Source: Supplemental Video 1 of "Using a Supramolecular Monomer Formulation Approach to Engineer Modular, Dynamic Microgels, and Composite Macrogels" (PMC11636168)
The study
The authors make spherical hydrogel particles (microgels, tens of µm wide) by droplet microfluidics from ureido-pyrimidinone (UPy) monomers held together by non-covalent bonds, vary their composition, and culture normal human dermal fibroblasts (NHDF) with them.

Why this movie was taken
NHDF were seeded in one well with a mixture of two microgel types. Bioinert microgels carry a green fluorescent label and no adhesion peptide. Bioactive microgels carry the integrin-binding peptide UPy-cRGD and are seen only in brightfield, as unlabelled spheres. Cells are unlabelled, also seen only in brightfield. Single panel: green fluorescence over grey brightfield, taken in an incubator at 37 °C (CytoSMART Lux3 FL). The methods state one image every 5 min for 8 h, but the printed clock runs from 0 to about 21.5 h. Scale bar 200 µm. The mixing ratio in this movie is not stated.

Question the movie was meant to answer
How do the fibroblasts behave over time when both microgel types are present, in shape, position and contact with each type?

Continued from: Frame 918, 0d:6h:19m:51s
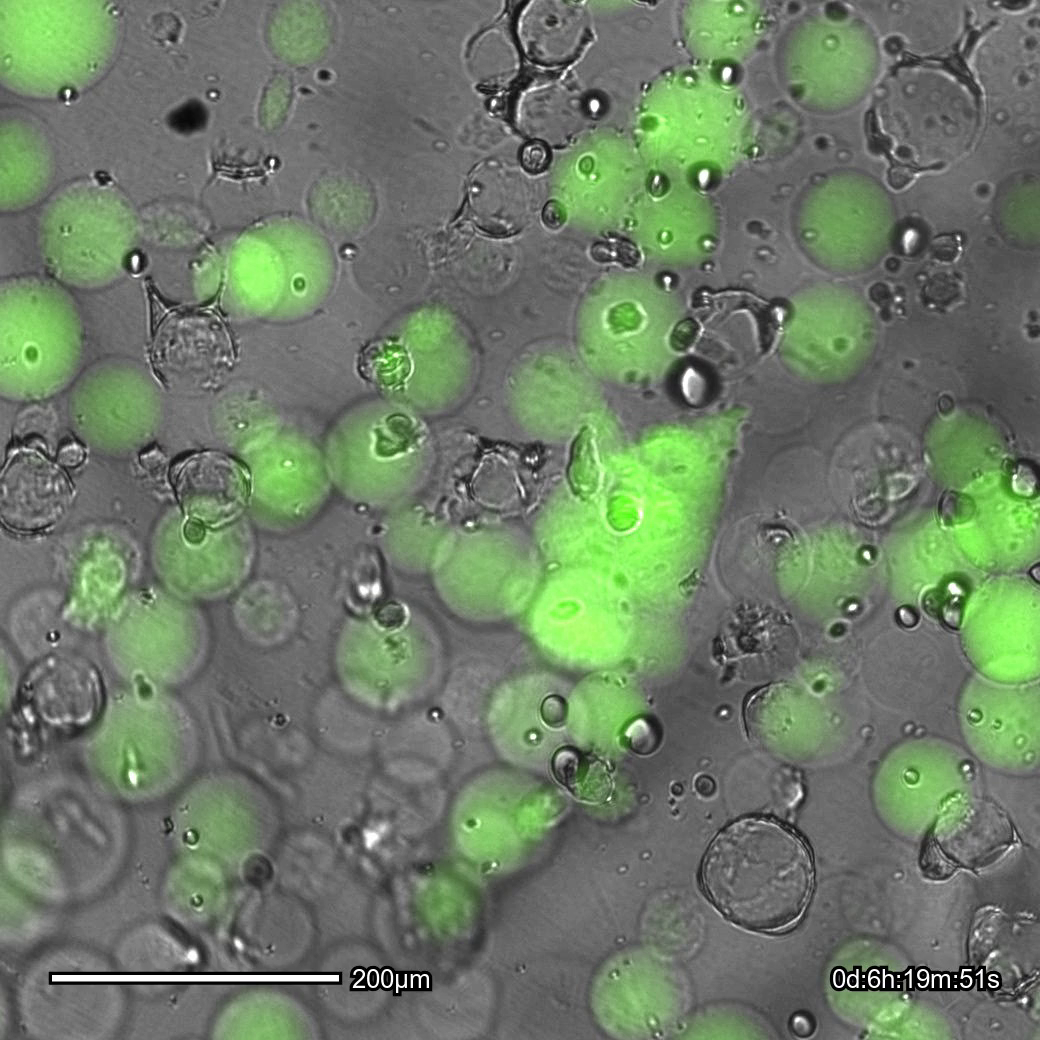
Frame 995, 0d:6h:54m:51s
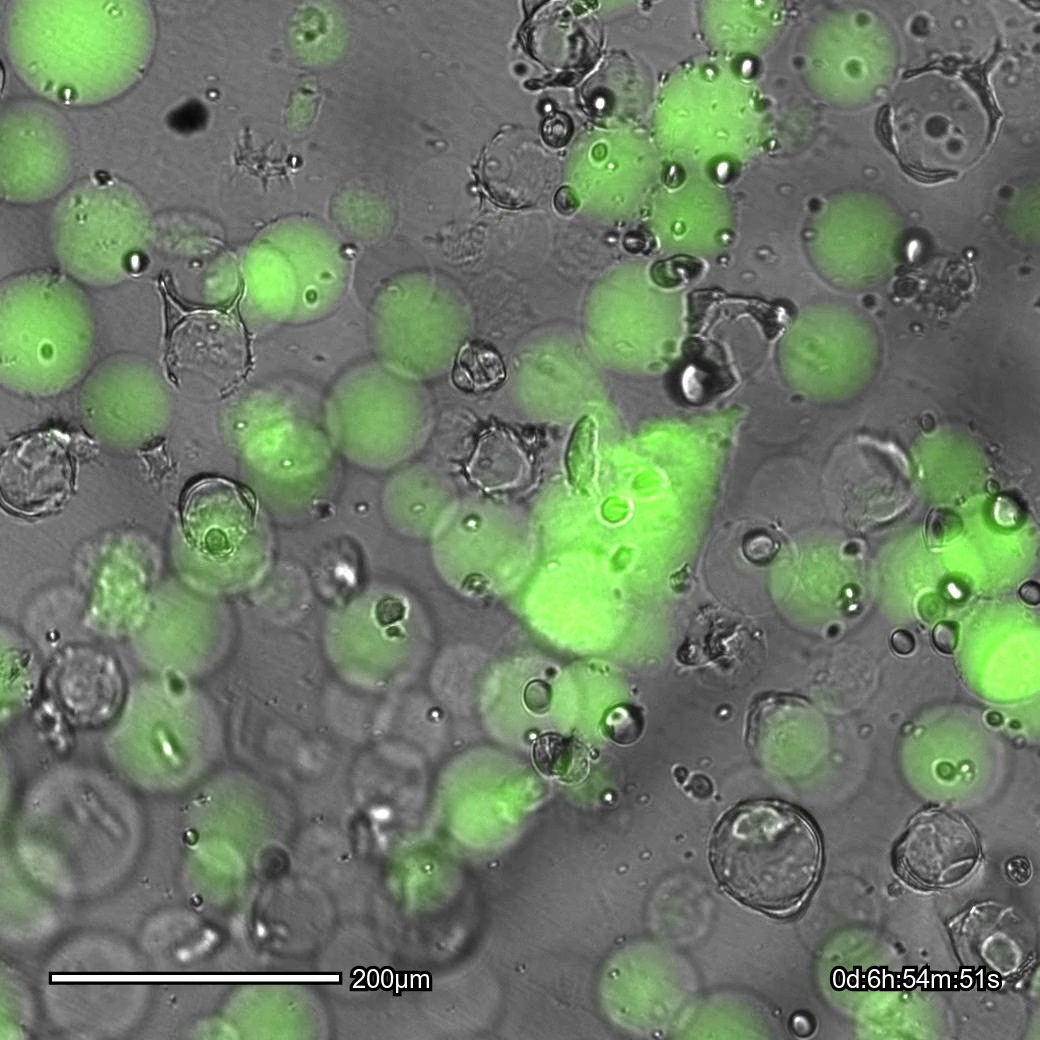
Fibroblasts on presumed cRGD spheres keep remodelling their attachments. At the far left, compact cells on an unlabelled sphere flatten into ragged arms, and a small neighbour becomes star-shaped, as actin-driven protrusion on ligand-bearing gel would produce. Beside the jagged gel, a cell spread under its sphere's upper margin does the reverse: after 6h30 it draws in and by 6h50 is a smooth ball about 25–28 µm wide. Loss of grip or rounding before division could explain this. On the sphere above it, an elongated cell appears along the upper margin by about 6h50.

The compact cell above the large ringed sphere disappears from its outer edge, and material now lies over the sphere's upper part. It probably pulled in and spread there, so the link to the faint neighbour did not last. The dense knot between the top spheres also loosens. The wrapped sphere at lower right separates from its inert contact, showing no durable bond.

Left of the jagged gel, a cell clump stays on an inert microgel until 6h40, then lies about 60 µm away by 6h50, still compact. Another loose cell apparently hops between inert microgels, roughly 90 µm in 5 min, again suggesting flow or rolling. On the jagged gel one cell stays round, but the other is now a spindle about 55 µm long and 18 µm wide. Elongation on inert gel is therefore possible, unless nearby cRGD gel anchors it.

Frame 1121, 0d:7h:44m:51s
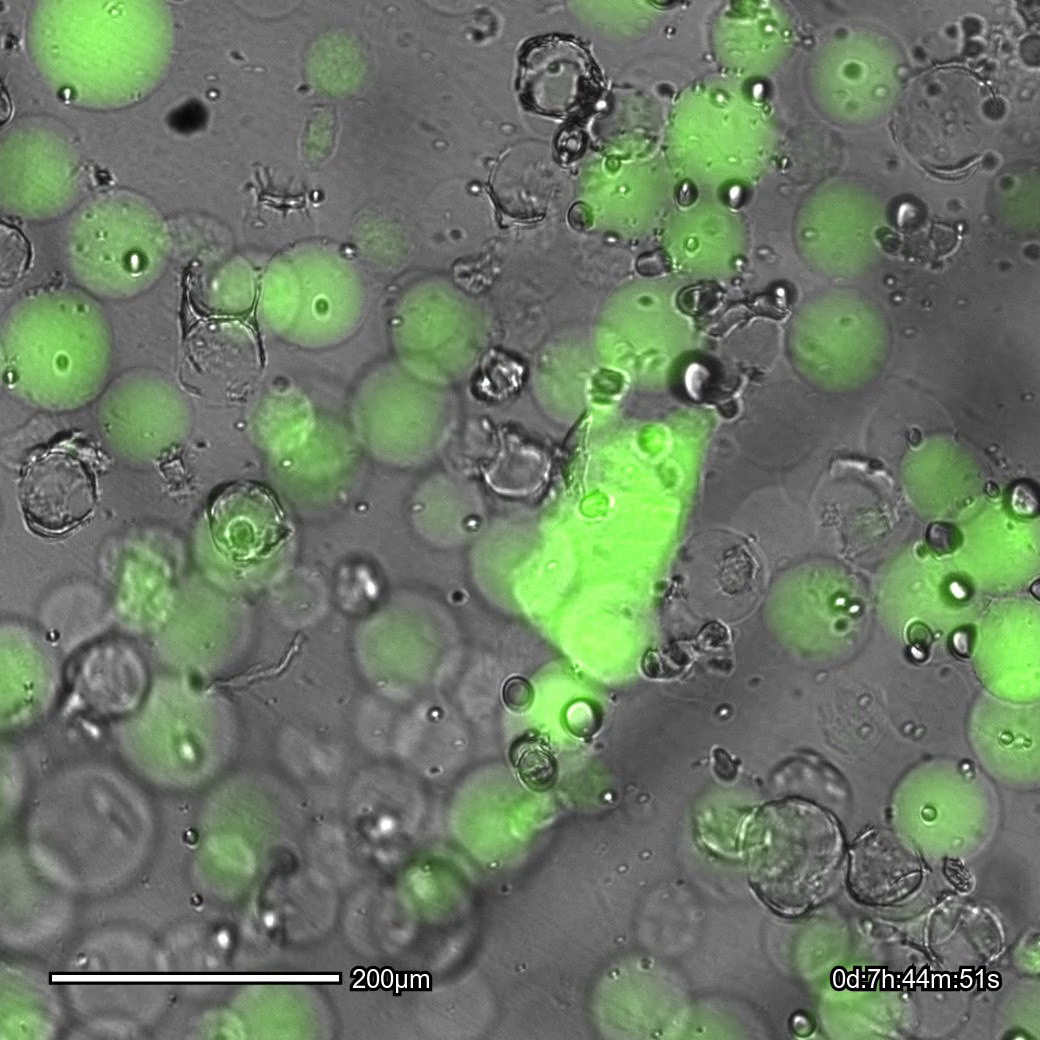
Fibroblast-coated spheres are drawing together, and on one unlabelled sphere a cell appears to divide. Right of the jagged gel, the rounded ball holds its shape until about 7h14, becomes two equal lobes within 5 min, and the pair flattens side by side, ragged by 7h44. Rounding, splitting and joint re-spreading fit mitosis, followed by renewed integrin grip in both daughters; a second cell landing between images is less likely but not excluded.

At lower right, the large ringed sphere and its wrapped neighbour close from about 118 to 62 µm between centres until their margins meet, and a third wrapped sphere approaches. Cells pulling on shared contacts would produce this, but inert microgels also move, so flow may help.

A nearby labelled microgel slides about 75 µm, mostly after 7h19, leaving the crescent behind on an unlabelled sphere. That possible exception was therefore overlap, not adhesion to inert gel. On the jagged gel, however, the spindle thins further and stretches toward the gel's upper tip; a wrapped sphere now abuts it and could be its support. Compact cells leave an inert microgel after 7h09; a similar body appears stepwise along the jagged gel, apparently rolling about 200 µm.

The upper-right bridge thins to faint arcs, through retraction or sphere rotation. At lower left, a thin strand about 80 µm long swings round and comes into focus. Its length stays constant, so it is as likely a passive fibre as an elongated fibroblast.

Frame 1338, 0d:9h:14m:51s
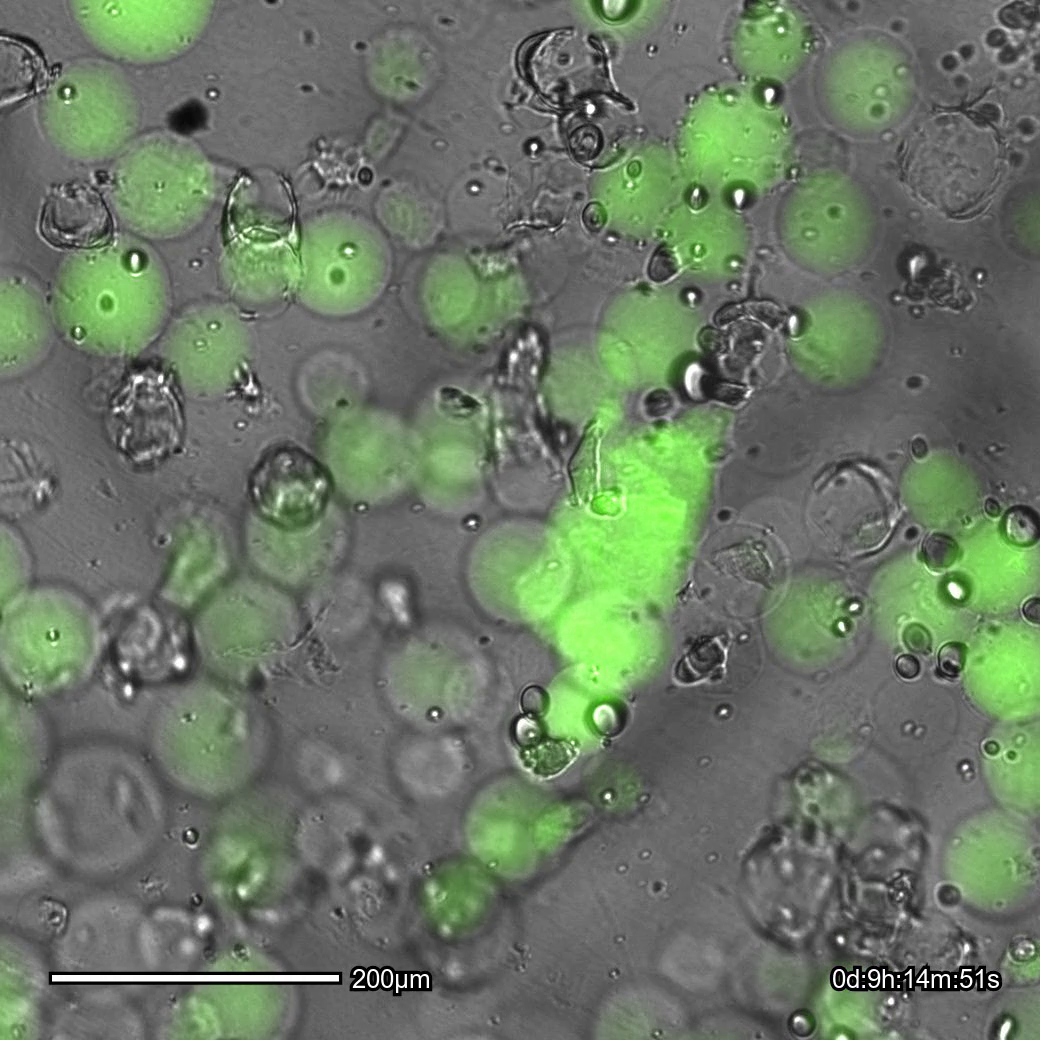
Fibroblasts are pulling cRGD spheres into compact assemblies while their actin-rich margins keep reshaping. At lower right, the large ringed sphere and its wrapped partners pack into one dense, three-dimensional clump, largely by 9h, with a faint upper sphere joining. Left of the jagged gel, a compact cell and the cell-lined sphere below it merge between about 8h45 and 9h into a column roughly 100 µm long. Actomyosin tension across shared adhesions would explain both, although tilting or flow could contribute.

Right of the jagged gel, a ragged cap extends into arcs around its sphere. On the sphere below it, the paired probable daughter cells broaden and lie along its margin by 9h10, as cells regaining integrin grip after division would. The upper-right sphere is now granular with a spiky cell on top, so the earlier thinning was probably not detachment.

On the jagged inert gel one cell remains drawn out for some 55 µm, with a taut straight edge ending at a round neighbour. Wrapped cRGD gel touches it, so its anchor is uncertain.

One ringed sphere moves clear of the inert microgel beneath it, showing that they merely overlapped. A loose lens-shaped cell travels roughly 130–180 µm within an hour, then stays compact against inert gel. After 9h, wrapped and inert spheres at upper left shift together, which points to flow rather than migration.

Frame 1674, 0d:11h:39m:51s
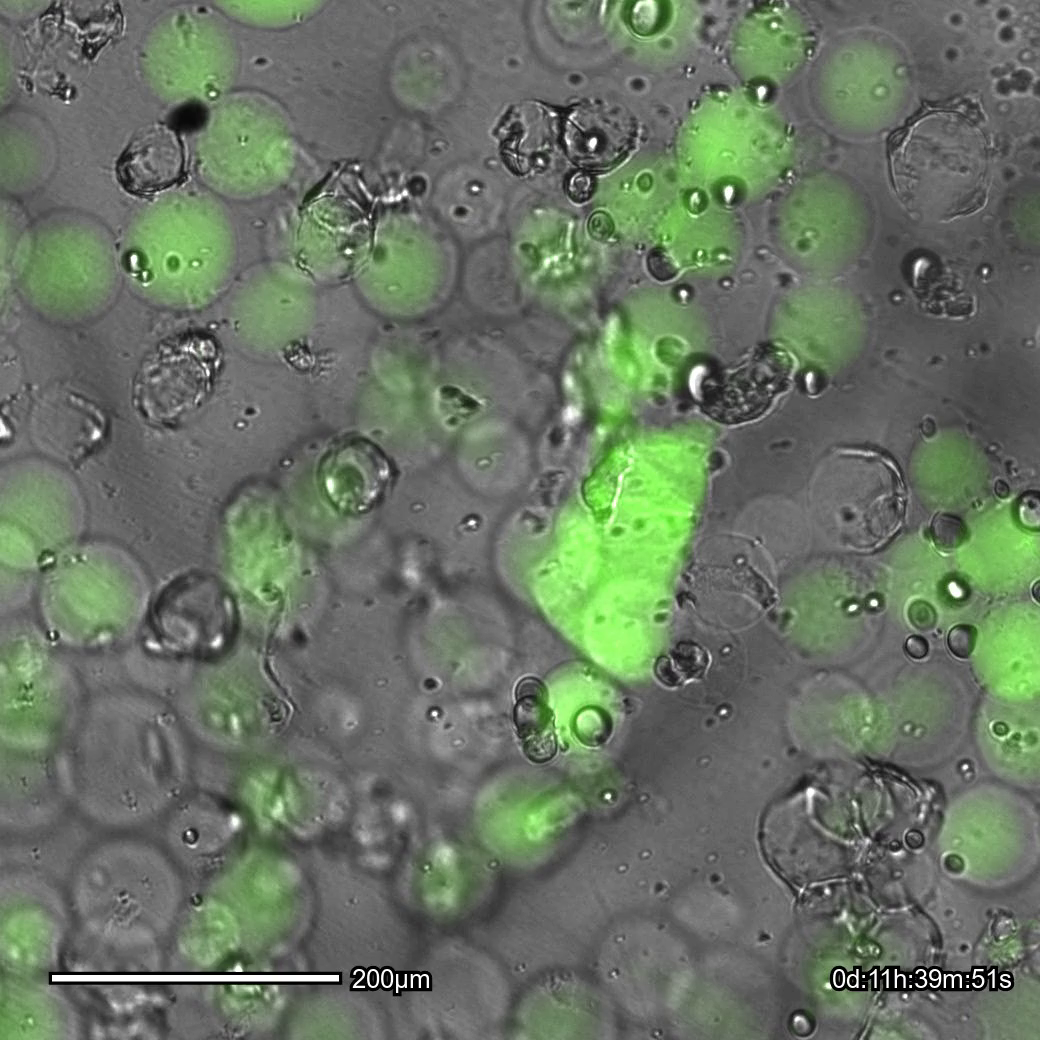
Fibroblasts that packed the cRGD spheres together are now spreading across the joints between them. In the lower-right assembly, granular cell material thins by about 10h24 into taut strands radiating from the central junction, and arcs then reach around a sphere below. Shared adhesions under actomyosin tension would produce this star, so the clump is re-spreading rather than simply tightening.

At the top, the arched cell pair becomes two ringed spheres side by side. At upper left, two long arms draw together beside a star-shaped cell, while another sphere's coat gathers into a polar knob that swings round as the sphere turns. Below, the thin strand turns through roughly 90° between about 10h and 10h25 and comes to lie along two labelled microgels. Its length changes little, so it was probably swung by moving gel or flow rather than actively extended.

Wrapped and inert spheres at upper left shift about 55 µm together while the jagged gel barely moves, so traction alone need not explain it. On the jagged gel's upper edge, the drawn-out cell rounds into a compact body by 9h44 and partly stretches again by 11h30, so whatever held it was not durable. Cells on the lower lobe remain compact. One star-shaped cell overlies a labelled microgel near the centre, but an unlabelled sphere could be its support.

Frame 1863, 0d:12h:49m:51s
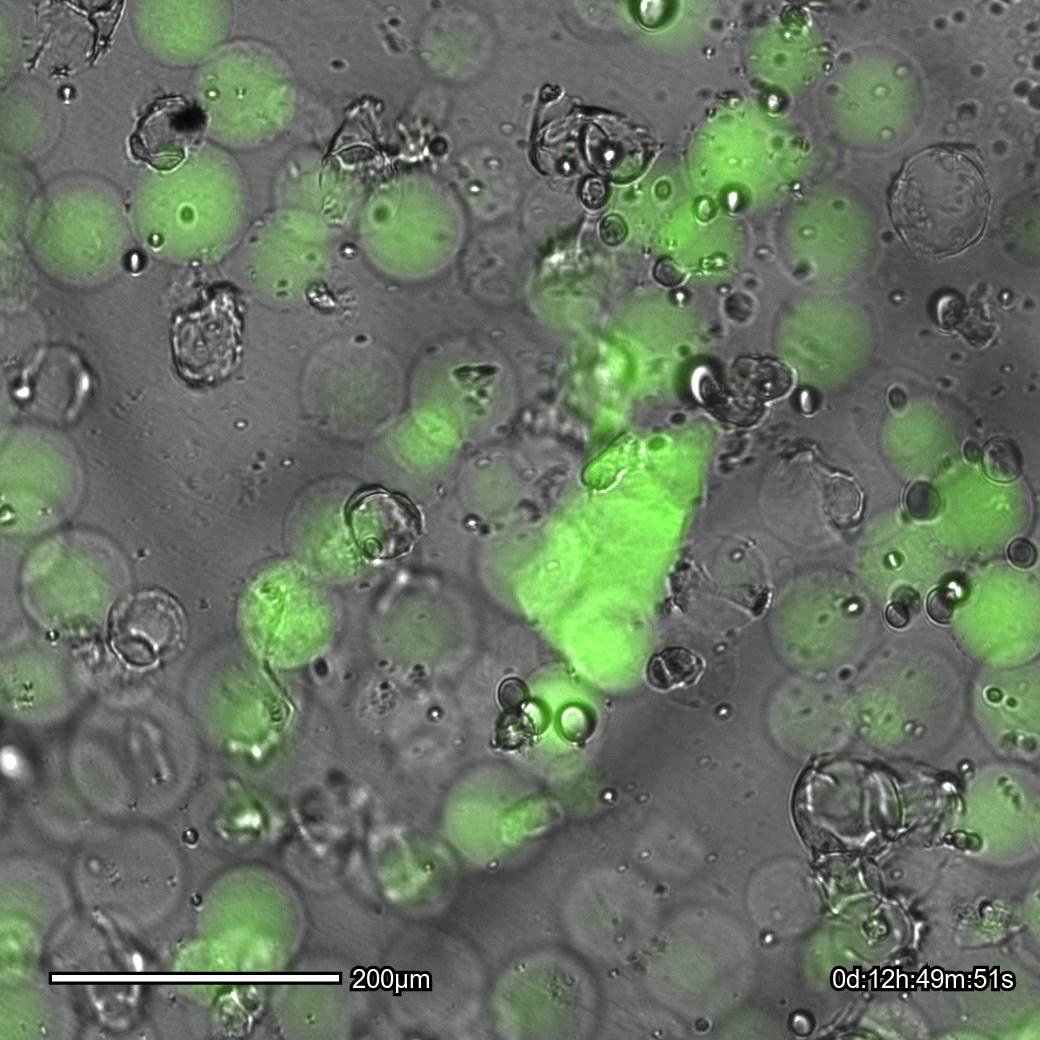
Fibroblasts on the presumed cRGD spheres are exchanging one grip for another: some coats smooth out while others gather back. At upper right, the spiky cell flattens into a thin, almost continuous ring by about 12h29, as actin-driven spreading over ligand-bearing gel would produce. Right of the jagged gel, a sweeping arc draws into a lobed patch on one side of its sphere, suggesting partial retraction, though rotation could hide some of it. In the lower-right assembly, the central star resolves into smooth arcs hugging the large sphere and its partners, which stay joined, consistent with sustained tension between shared adhesions.

On inert gel below the jagged piece, a column of compact cells crumples into a ragged cluster by 12h39 without wrapping the microgel.

Upper-left spheres of both types move about 25–35 µm upward while a ringed sphere left of the jagged gel and its inert neighbours move downward. Opposing motions rule out stage drift alone; local flow or settling fits. The long process bends as the labelled microgels beside it approach each other, so it may be carried passively.

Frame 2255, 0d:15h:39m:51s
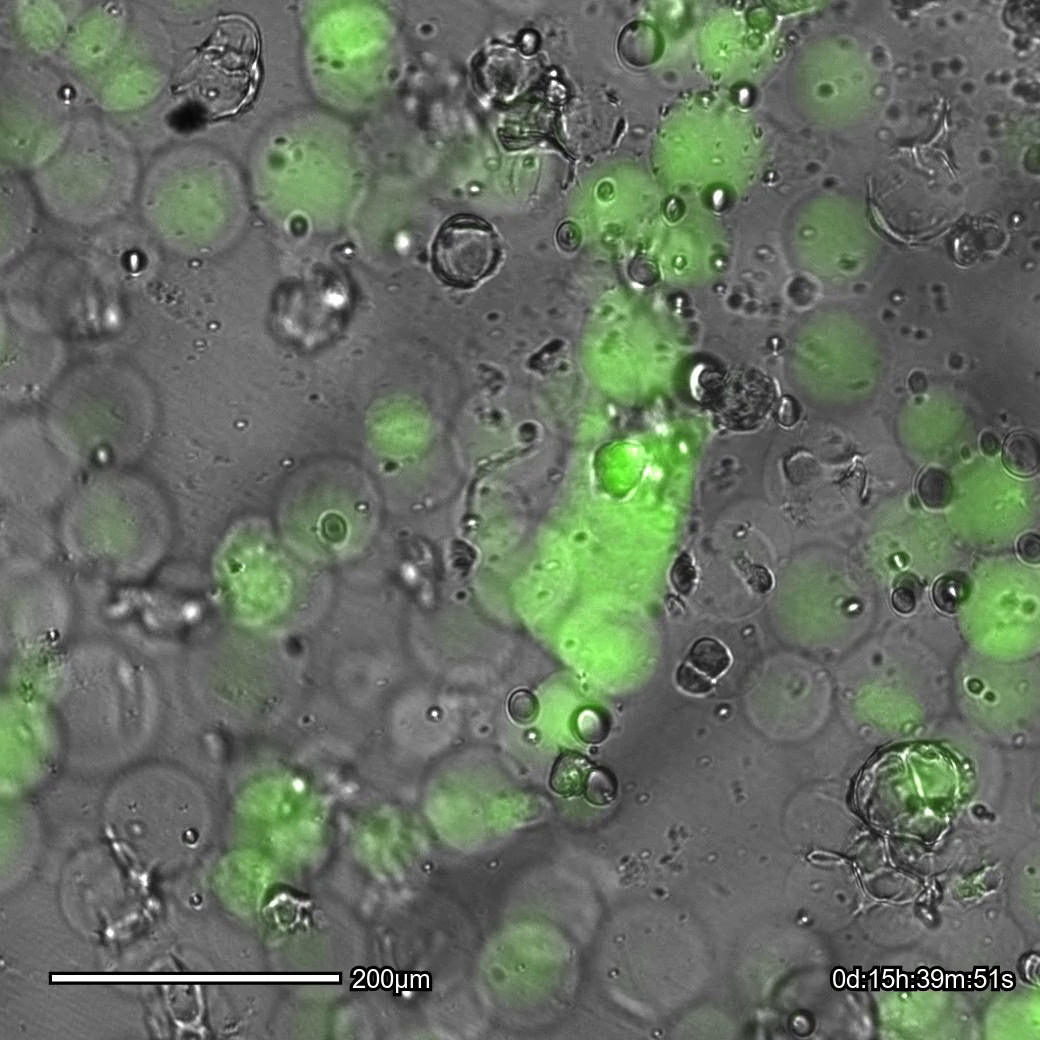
Fibroblasts keep their coats on cRGD spheres as those spheres move, but hold nothing firmly on inert gel. Left of the jagged gel, a ringed sphere apparently travels about 140 µm between 13h49 and 14h14 with its coat intact; the labelled microgel it overlapped stays behind. The long process leaves the labelled microgels and drifts about 170 µm by 15h14. It stays extended with lobed ends at roughly 2 µm/min, too fast for typical fibroblast crawling, so flow probably carried it. Below the jagged gel, compact cells slip around an inert microgel without spreading.

Grip on cRGD is still being remodelled. The upper-right ring opens into a lower arc and a star-shaped cell, while right of the jagged gel one cap shrinks to a compact body and a granular clump rounds up, consistent with actomyosin retraction. At lower right, the paired spheres become a tighter stack, through traction or tilting, and branched processes spread below.

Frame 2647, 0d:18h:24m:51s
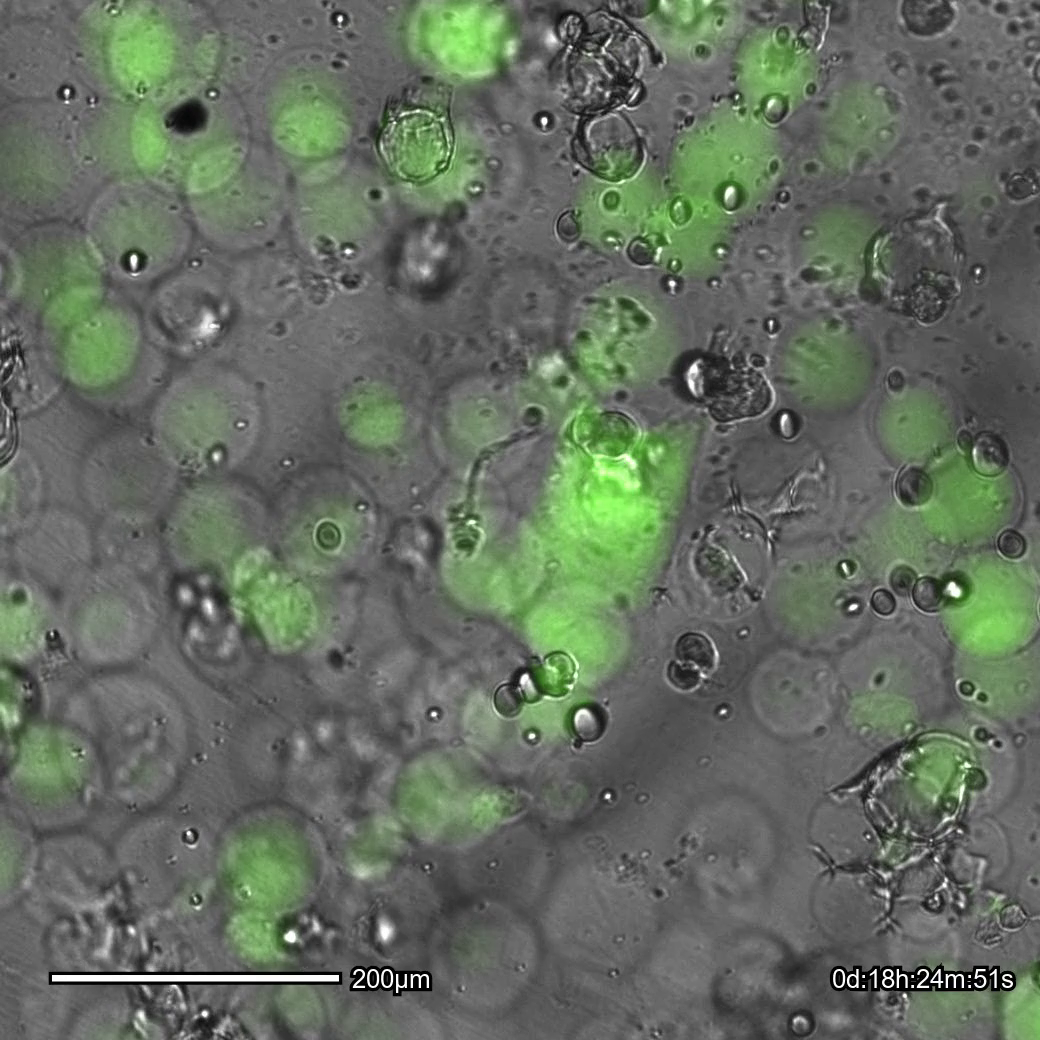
Fibroblasts are re-spreading on the presumed cRGD spheres and holding their coats as the spheres travel and meet. A ringed sphere above and left of the jagged gel apparently travels about 120 µm between 16h29 and 16h54, then settles against the cell-covered sphere at the top. At about 5 µm/min this is far faster than fibroblasts crawl. The upper-left coated sphere moves a similar distance, mostly after 17h24, as its coat becomes a nearly complete, ruffled ring. Flow probably supplies the transport, while integrin adhesions keep each coat attached.

Earlier retraction was not detachment. At upper right, the arc and star-shaped cell give way to arcs on both sides of a sphere. Right of the jagged gel, the compact body lengthens by 17h54 and arcs reappear around it. At lower right, the ring draws out sideways into a pointed web by 17h24, suggesting protrusion to a new anchor under tension.

On inert gel, compact cells hop about 75 µm up the jagged gel's lower lobe without spreading. The long strand barely changes shape, which favours a passive fibre over a crawling fibroblast.

